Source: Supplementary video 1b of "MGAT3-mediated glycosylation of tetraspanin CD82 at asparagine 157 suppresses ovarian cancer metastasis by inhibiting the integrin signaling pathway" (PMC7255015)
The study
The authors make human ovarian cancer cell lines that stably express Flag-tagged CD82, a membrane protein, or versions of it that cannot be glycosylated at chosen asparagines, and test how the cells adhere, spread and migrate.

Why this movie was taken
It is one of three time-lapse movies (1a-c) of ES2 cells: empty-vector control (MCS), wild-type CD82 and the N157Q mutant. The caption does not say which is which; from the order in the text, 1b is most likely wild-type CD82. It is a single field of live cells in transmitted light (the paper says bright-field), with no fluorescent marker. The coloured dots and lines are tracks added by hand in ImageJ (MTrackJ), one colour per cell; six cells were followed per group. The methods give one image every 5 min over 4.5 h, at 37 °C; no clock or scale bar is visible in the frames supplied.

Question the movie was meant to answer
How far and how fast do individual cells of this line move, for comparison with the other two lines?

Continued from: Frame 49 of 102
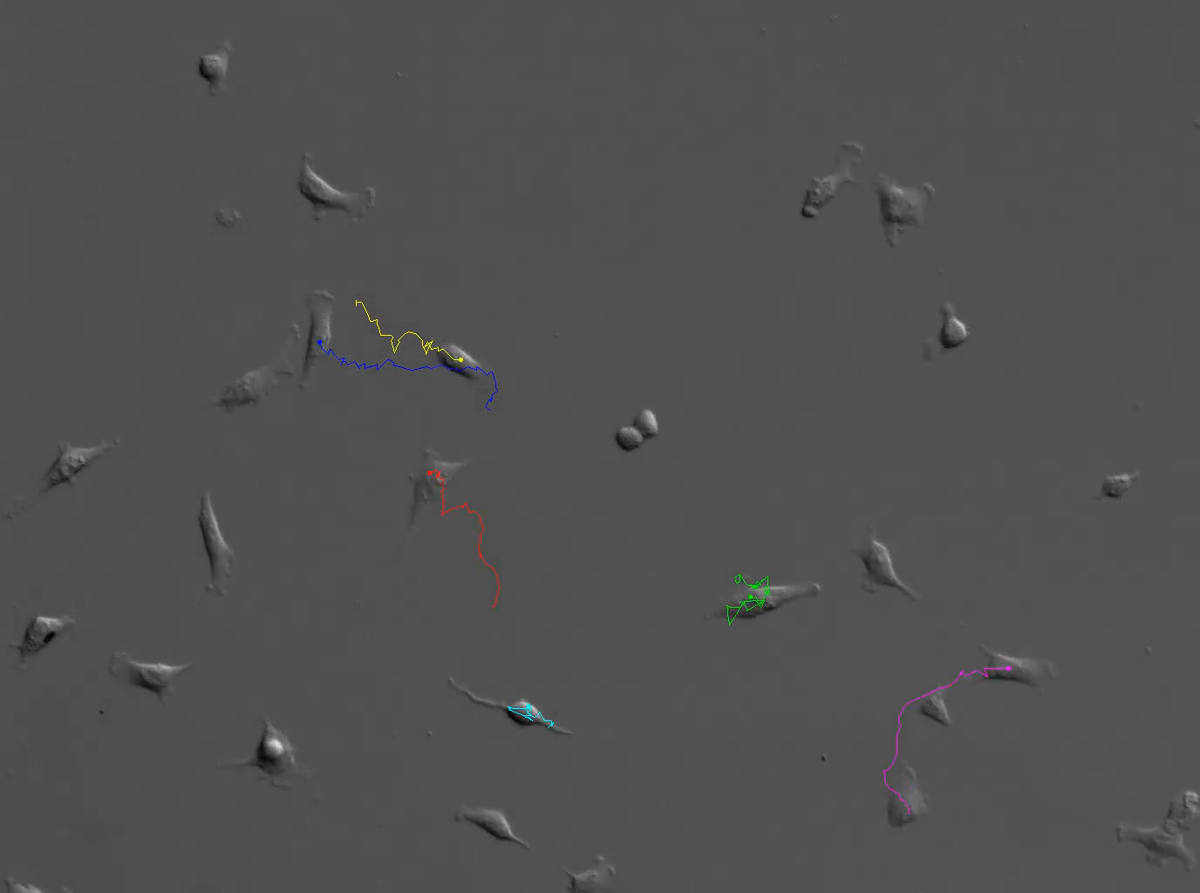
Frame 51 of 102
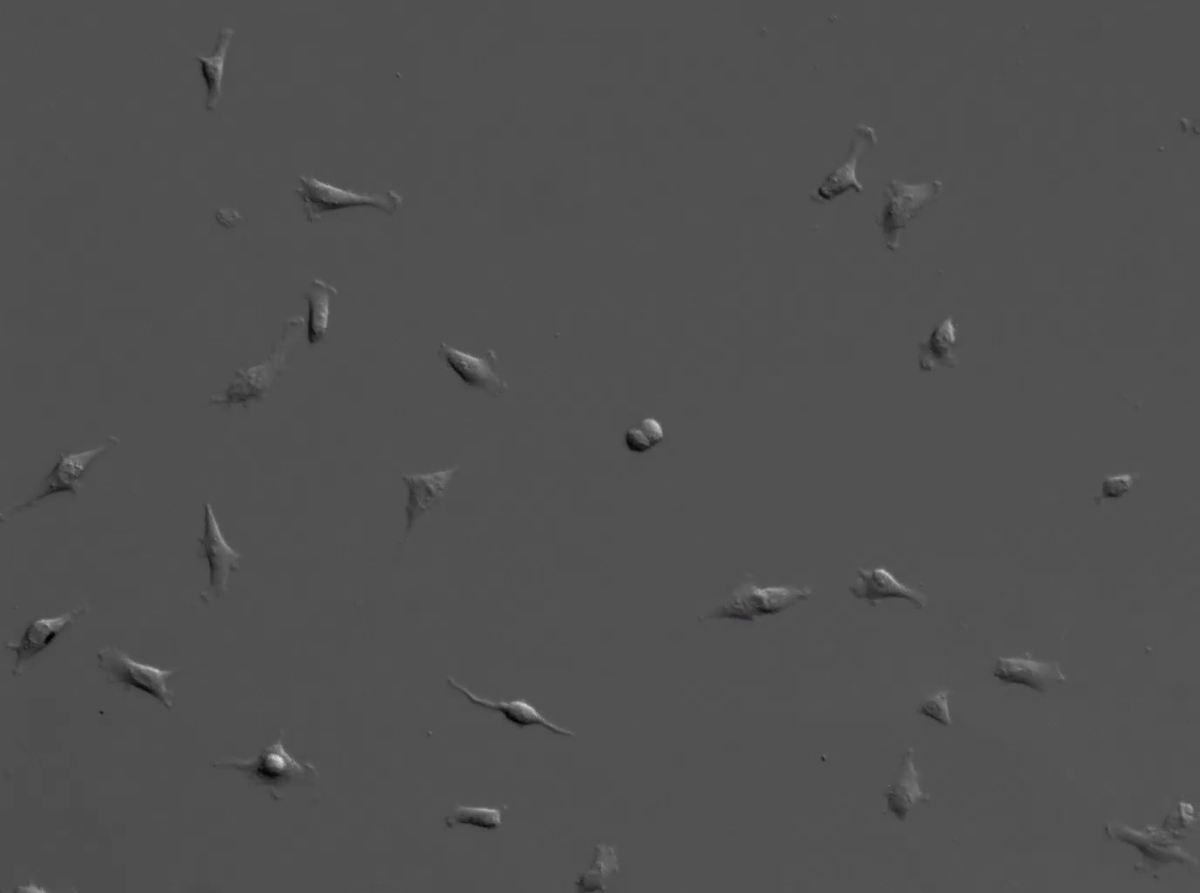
The cells again shift by dropping one anchored end, and the surviving end decides what follows. The blue-tracked cell loses its long tail in the last step and recoils into a short body behind its upper front, probably through myosin contraction. The long cell near the top loses its upper corner first, then stretches its opposite arm further. The bottom-edge cell draws in its tail and ends as a blunt rod, so release again gives mainly compaction.

The compact cell at top left regrows a process at each end, and the rounded upper-right cell flattens with new lobes, undivided, which further supports adhesion collapse and recovery. The central daughters stay round and press closer instead of respreading.

The tracks end one step before this frame, after 245 min. The blue- and magenta-tracked cells ended a little over two typical cell lengths from their starts, the red- and yellow-tracked cells about one and a half, and the cyan- and green-tracked cells less than half. Persistence of one front, rather than shape change, probably separates them; CD82's contribution needs the other lines.

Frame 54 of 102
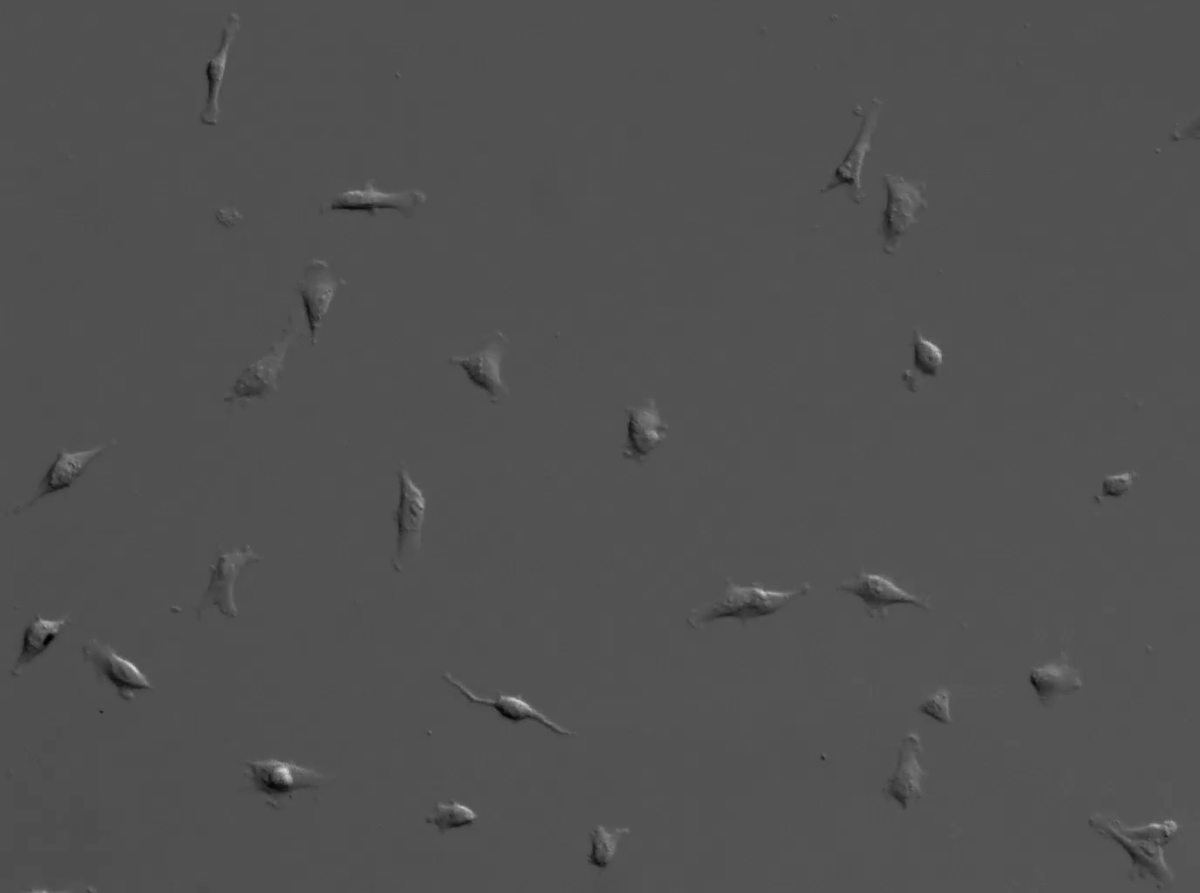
The central daughters begin leaving their mitotic shape. They press together, a small protrusion appears by the third frame, and in the last step the mass flattens and extends irregular lobes, as expected when integrin adhesions re-form and cortical tension falls. The boundary between them is now indistinct, so whether a midbody bridge still joins them cannot be judged.

Elsewhere, lost anchors again have different outcomes. In the close-up, the tapered cell drops its upper spike within one step and flattens around a side arm, while the triangular cell loses one corner and becomes a long spindle. The ball-bearing cell gives up its thin process and keeps a lamella opposite, leaving the ball toward its probable rear.

The blunt rod near the bottom edge moves toward its lobed end, so its compaction was temporary. The long cell near the top also advances as its rear follows. The upper-right cell spreads, then becomes compact again with a small outlying lobe, so the recovery I described has not held.

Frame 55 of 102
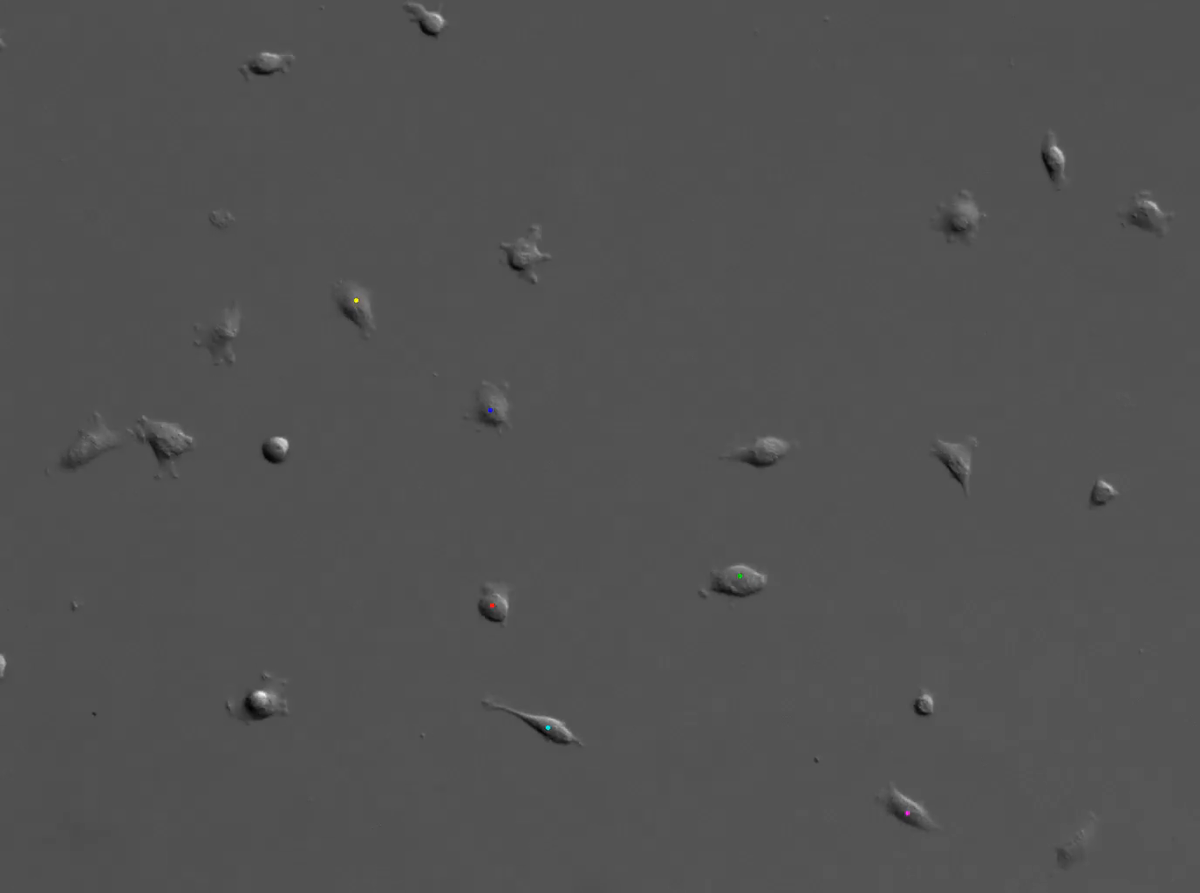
The cells did not make this change: the recording has almost certainly returned to its start. Every cell jumps to a new place and shape in one step, the respreading daughters are gone from the centre, and the six tracks are single points again. The broad, multi-armed cell with a smooth sphere beside it matches the opening scene, while the debris stays nearly where it was, so this is the same field. The 54 frames already seen, at 5 min each, account for the stated 4.5 h, so this step is neither collective rounding nor a burst of migration.

The reset does allow a start-to-end comparison. At the start many cells are compact, with short competing protrusions; by the end more are stretched into spindles or triangles. That supports early spreading and polarisation after plating or disturbance. The cyan- and green-tracked cells start close to where they ended, which fits their poor net travel despite constant reshaping.

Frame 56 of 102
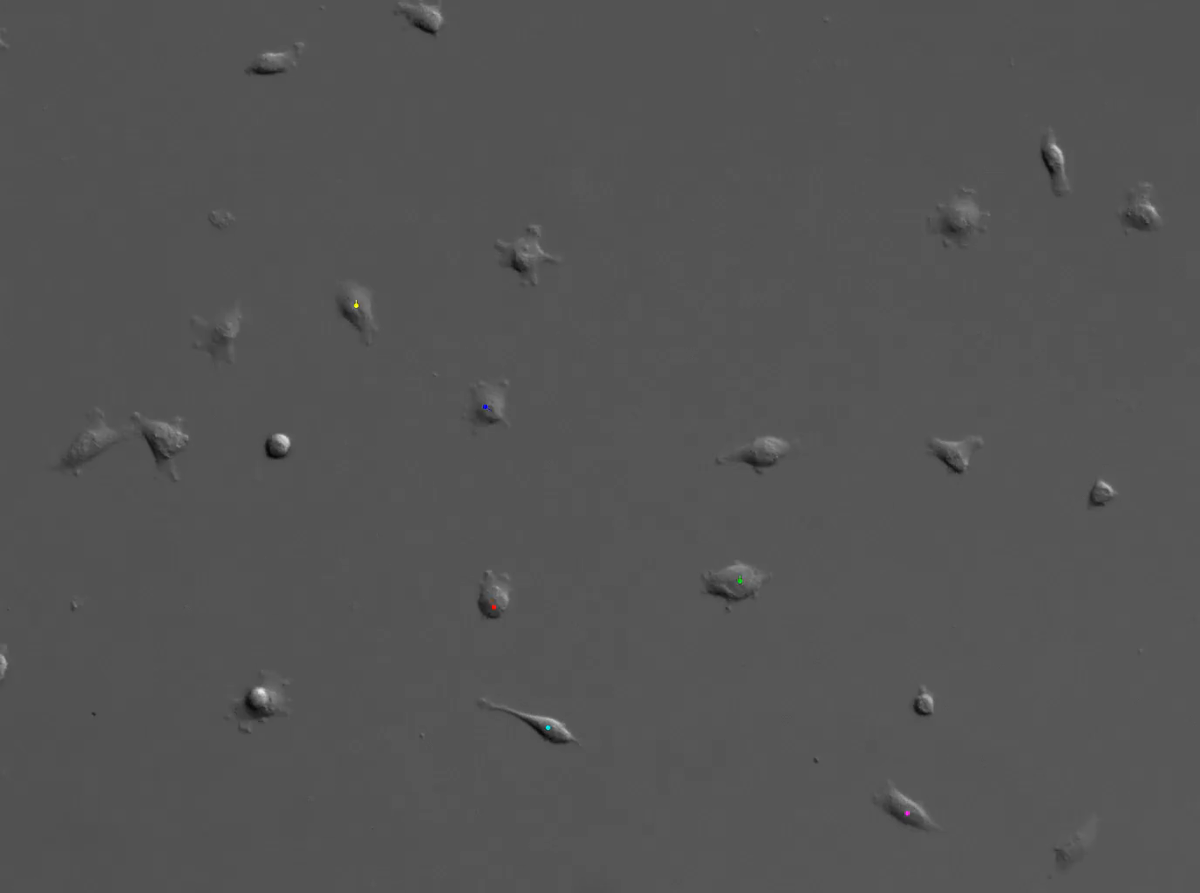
With the recording now replaying its first five minutes, the cells are mostly spreading rather than migrating. The green-tracked cell flattens and pushes a ragged margin out at both ends, and a new lobe appears below while its body hardly moves. The red-tracked cell widens its upper protrusion, but its body does not yet follow, which fits the later advance I described. Actin assembly is probably testing several directions before integrin adhesions stabilise one front.

The triangular cell to the right of centre does the opposite. It loses its long lower tail within this single step and draws up into a blunt body between two upper arms, as expected if tail adhesions failed under myosin tension. So abrupt release is already at work in the first minutes, alongside spreading.

The sphere beside the far-left pair stays round, and the cyan-tracked cell keeps its shape and place. The blue-tracked body shifts slightly. One step is too short to judge speed.

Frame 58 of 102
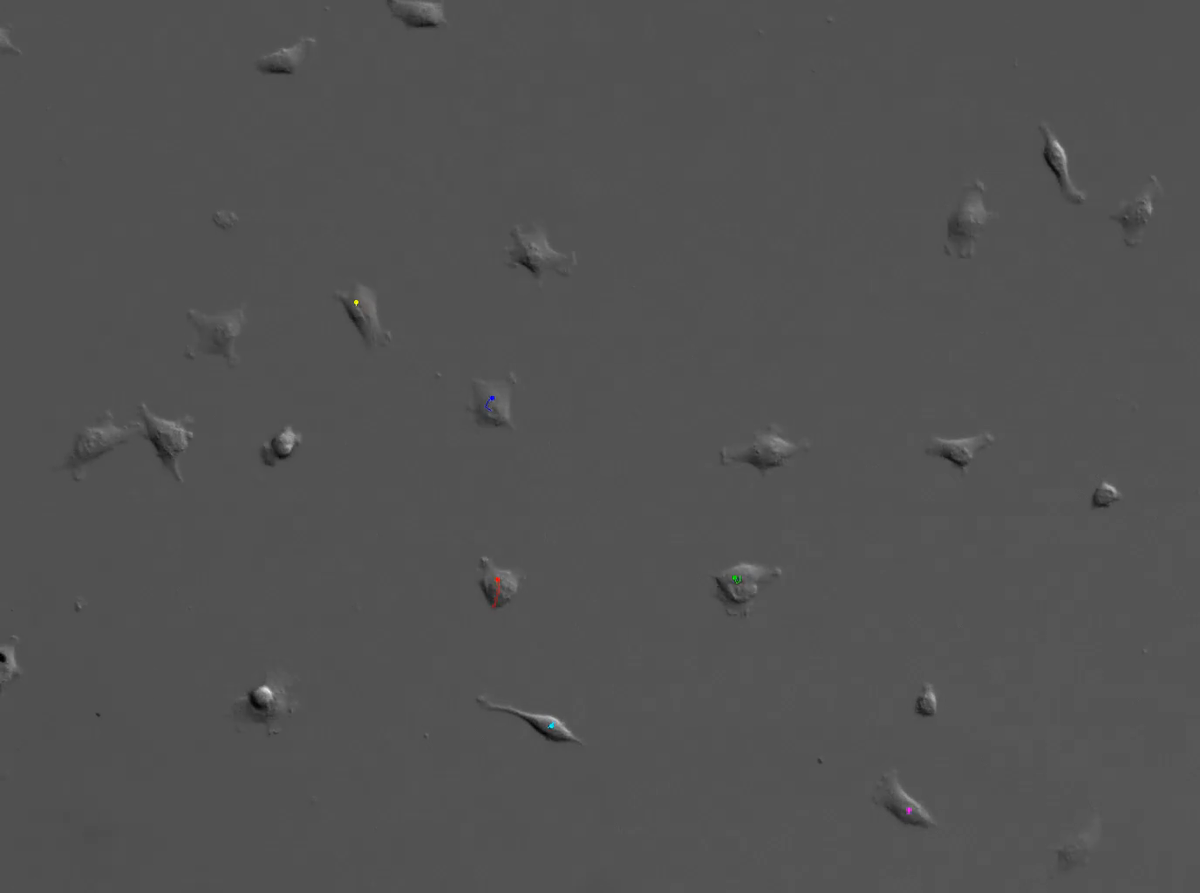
The cells are gaining anchorage and starting to break symmetry, still in the replayed opening minutes. The sphere beside the far-left pair shows the first stage: small lobes appear at opposite sides of its base, then the lower one enlarges as the sphere becomes irregular, probably as actin protrusions capture new integrin adhesions. The left-hand cell of the upper-right trio shows the next stage. It keeps short points around most of its edge through the first step, then stretches along one axis within the second, with protrusions concentrated at both ends and no single front chosen.

The red-tracked body now follows its upper protrusion, mostly in the first step, then slows as it broadens. The blue-tracked cell flattens into a four-cornered sheet and moves only slightly, while the cyan- and magenta-tracked cells hardly move.

The cell below the sphere already carries its ball on a spread margin, so the ball was there before the cell began to polarise.

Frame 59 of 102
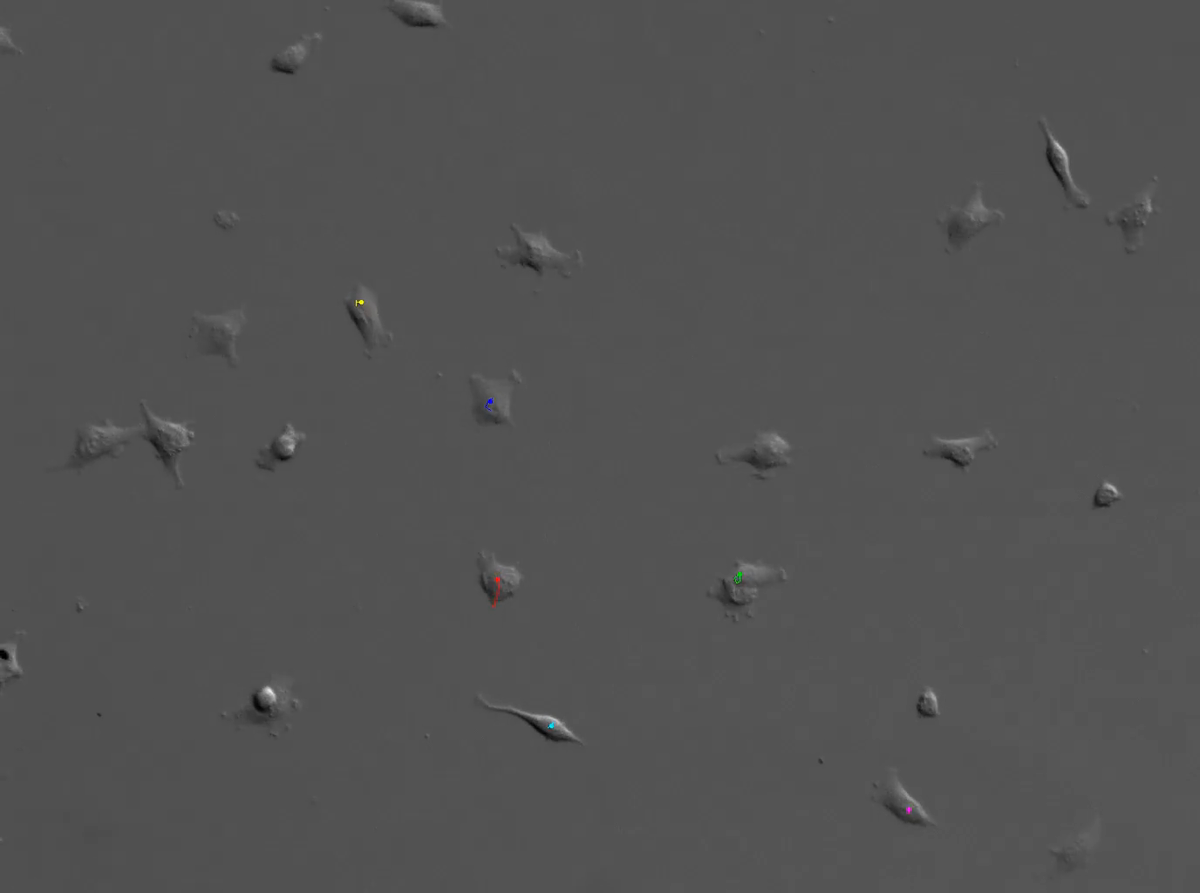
The cells are still choosing among several fronts in this five-minute step, and early choices are easily reversed. The left-hand cell of the upper-right trio loses its two-ended shape: its lower end narrows and a side arm grows, leaving it three-pointed. The axis I described earlier was therefore not stable polarity, probably because its new adhesions had not matured enough to hold.

The sphere beside the far-left pair continues to gain anchorage. Its lower lobe reaches farther out as a thin sheet while the tall body stays in place, so spreading precedes travel. Elsewhere, weak corners are pulled in: the four-cornered cell above the far-left pair loses a lower corner, and the yellow-tracked cell withdraws its upper side point, probably through myosin contraction, with only a slight body shift.

The green-tracked cell forms a crease between its upper arm and lower body without travelling. The red-tracked body almost pauses as its upper protrusion broadens, and the cyan- and magenta-tracked cells stay put.

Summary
These sparse ES2 cells crawl by actin-driven protrusion, integrin anchorage and probably myosin-driven retraction. None of these molecules is visible. In the first 25 min many cells spread more than they travelled, suggesting recent plating or disturbance. By 50–90 min several had favoured one front and stretched out, but direction stayed changeable. The red-tracked cell made most of its gain by 90 min, and the blue- and magenta-tracked cells moved farther afterwards. Long processes often disappeared within one 5-min step. Bodies advanced when a front remained opposite, but otherwise compacted or turned. The cyan- and green-tracked cells kept reshaping with little net travel, so shape change and displacement are separable. Two untracked cells rounded and divided, cleaving at about 80 and 225 min. Frame 54 (265 min) ends the recording; frames 55–102 replay its first 48 frames.

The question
The movie answers this partly. Individual cells differ widely. When the tracks end (frame 50, 245 min), the blue- and magenta-tracked cells lay a little over two typical cell lengths from their starts, the red- and yellow-tracked cells about one and a half, and the cyan- and green-tracked cells less than half. The mean is about 1.4 cell lengths, or a third of a length per hour. Path lengths exceed net distances, especially for the green-tracked cell. Without a scale bar I cannot give micrometres per hour. In the companion movies 1a and 1c, six coloured tracks each averaged roughly twice this net distance over about the same number of steps (means about 223 and 245 against 115 image pixels). If scale and interval match, this line is the slowest of the three, as expected if it is wild-type CD82. That identity is inferred, each line is one field with six or so chosen cells, and 1c's cells began more stretched, so CD82 is not proven as the cause. In other cells CD82 impairs protrusion and retraction, leaving long tails (PMC3522597). Here most tails dropped abruptly, although the cyan-tracked cell kept its long process.

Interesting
1. Contact outcomes vary. One pair parted by frame 23, its thread probably leaving a short strand behind (frame 24), while in the far-left cluster one cell probably crossed its neighbour (frames 27–45). CD82 might influence contact inhibition, but this is only a guess. Moderate confidence in the crossing; test with membrane-labelled cells, scoring collisions in all three lines.

2. Daughters recover differently. The first pair re-adhered soon after division (frames 19–23), shortened into one triangular body (frame 38), then showed two bodies across a crease (frames 40–44), perhaps through overlap or failed abscission. The central pair stayed round and pressed together until frames 53–54. High confidence in both divisions, low in the first pair's fate; test with nuclear, midbody and membrane labels.

3. The ball-bearing cell carries a smooth ball in frames 1, 19 and 51, but it blends into the body in frame 35. It could be the cell's own thick nuclear region, or a riding or engulfed cell. Low confidence; test with confocal stacks and nuclear and membrane labels.

